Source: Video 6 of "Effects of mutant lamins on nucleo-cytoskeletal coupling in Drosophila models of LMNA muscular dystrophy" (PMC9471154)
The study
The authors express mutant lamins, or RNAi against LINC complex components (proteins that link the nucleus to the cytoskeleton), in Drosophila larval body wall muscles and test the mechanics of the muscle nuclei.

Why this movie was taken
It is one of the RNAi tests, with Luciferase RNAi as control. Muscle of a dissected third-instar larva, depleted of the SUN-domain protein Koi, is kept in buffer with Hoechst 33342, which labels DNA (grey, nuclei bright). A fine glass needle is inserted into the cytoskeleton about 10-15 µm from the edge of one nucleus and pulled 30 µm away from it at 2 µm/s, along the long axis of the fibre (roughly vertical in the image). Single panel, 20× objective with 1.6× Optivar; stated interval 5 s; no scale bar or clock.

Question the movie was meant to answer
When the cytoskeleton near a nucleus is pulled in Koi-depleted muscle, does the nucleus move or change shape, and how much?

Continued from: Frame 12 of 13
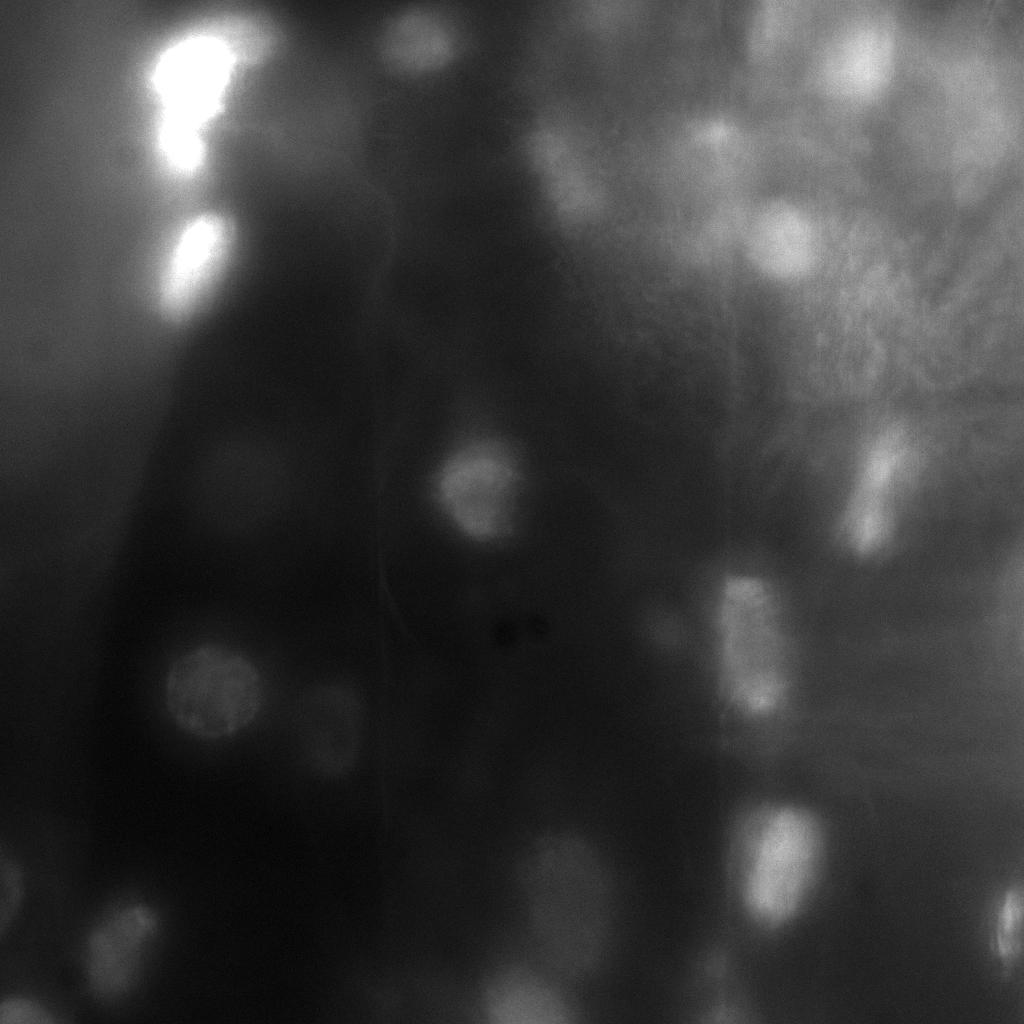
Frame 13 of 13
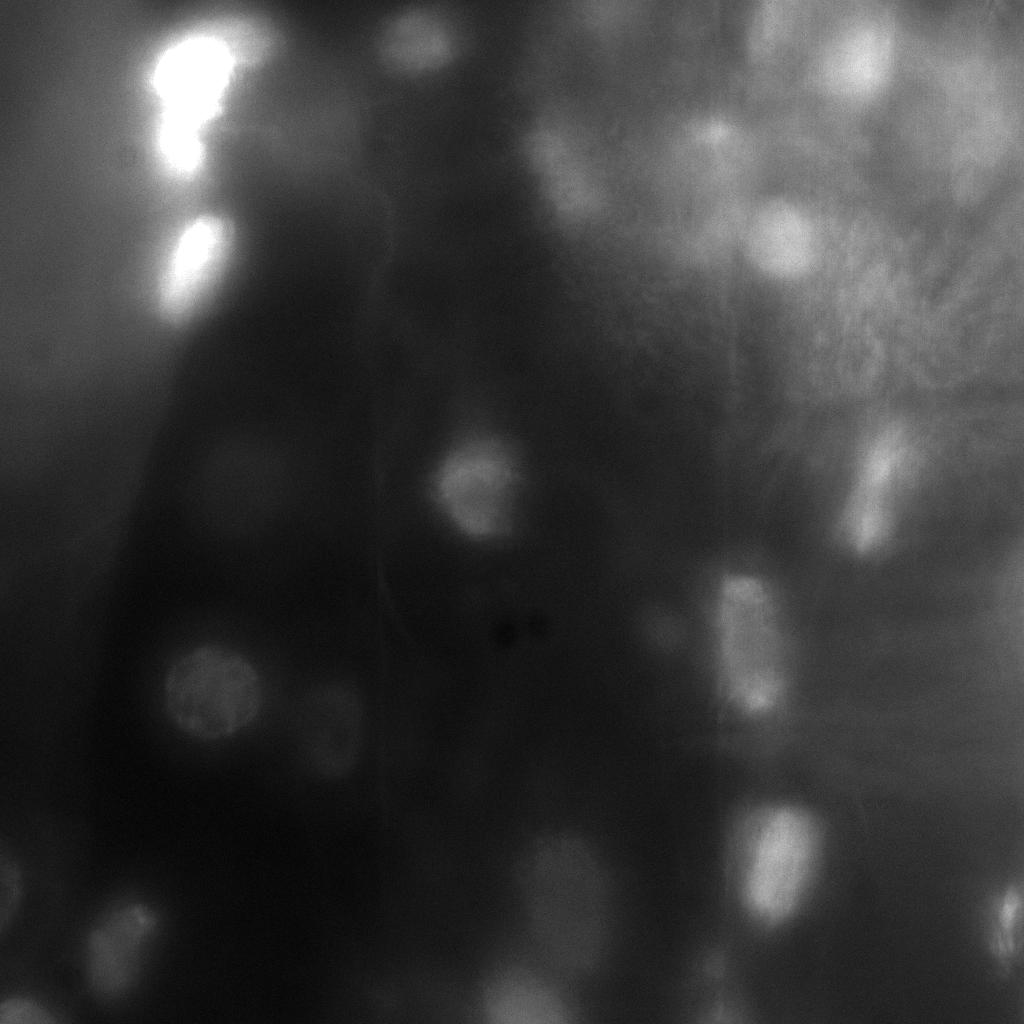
The muscle cytoplasm has nearly finished recovering on this timescale. The target nucleus retreats by at most about 2% of its length, barely more than its flankers' jitter, and the small sideways shift is shared with them. Its outline is unchanged. Recoil, slowing creep and now near-standstill fit viscoelastic recovery approaching a plateau, with roughly a quarter of the displacement, about 3 µm, still unrecovered 15-20 s after release. That remainder is probably rearranged or locally damaged lattice, though recovery slower than this recording could detect remains possible.

Overall, in this Koi-depleted fibre the nucleus moved with the pulled cytoplasm, with a lag at first and then more closely. It narrowed and tapered reversibly, with no net lengthening at full pull. Force can therefore still reach the nucleus, through surrounding lattice, drag, residual Koi or other links. Little strain in the lamina and chromatin would be expected if tethers were weakened, but a stiff nucleus would look similar, so only comparison with the Luciferase control can show what Koi loss changed.

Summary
Larval muscle nuclei sit in a shared contractile and microtubule lattice, to which LINC complexes (here depleted of Koi) normally anchor the lamina. The needle began to retreat between 5 and 10 s. At first the cytoplasm beside it stretched or slipped, and the target nucleus gained only about a sixth and then a third of the needle's steps (to 15 s). It then followed more closely, taking about half and then nearly two-thirds of the last two steps by 25 s. During the hold to about 40 s, nucleus and gap stayed constant. When the needle left, by 45 s, the nucleus sprang back by about 60% of its displacement and then crept to near-standstill by 60 s, with about three-quarters regained, as expected of a viscoelastic lattice. At full pull it was narrower and more tapered than at baseline but no longer.

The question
Yes, the nucleus moves: by frame 6 it has advanced about two-thirds of its length, roughly 14 µm if the needle's whole travel was 30 µm. That is nearly half the needle's displacement. Its shape changes little: width falls by about 15% and the taper sharpens, with no net lengthening. This relaxes after release (frame 10), although tilt or focus could contribute.

The movie answers the question clearly for displacement (frames 1, 4, 6, 10) and partly for deformation. In the paper's Luciferase control movie, a nucleus pulled by a similar distance advanced less, about 8 µm, yet lengthened by about 6% and narrowed by about 9%, then returned to its starting length. More movement with less lengthening after Koi loss would fit weakened tethers to the lamina, but one nucleus per condition, at different distances from the needle and without a measure of remaining Koi, cannot establish it.

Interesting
1. Distant nuclei move with the pull. One farther back advances about half as far as the target, and one beyond the needle also shifts. Nuclei outside two faint lengthwise lines barely move. The lines may be fibre borders, making the still "flankers" neighbouring cells. In the control, nuclei behind and ahead of the target also move while those to the side do not, so this spread does not depend on Koi loss. Movement: sure; borders: moderately. Test with membrane and Z-disc markers, mapping strain.

2. Force transmission rises during the pull, from about a sixth to nearly two-thirds of each step. The lattice may stiffen once slack is removed, or respond with delay. Moderately sure. Vary pull speed and distance, and depolymerise microtubules or actin.

3. Recovery is incomplete. The target stays about 3 µm forward and looks about 5% shorter than at baseline, and the distant nucleus also remains forward. The control nucleus is likewise left about a third of its displacement forward, so this is not peculiar to Koi loss. Lattice may have rearranged or torn, or prestrain from needle insertion may have been released. Displacement: fairly sure; shape: low confidence. Record before insertion and for minutes afterwards in 3D, with labelled sarcomeres.

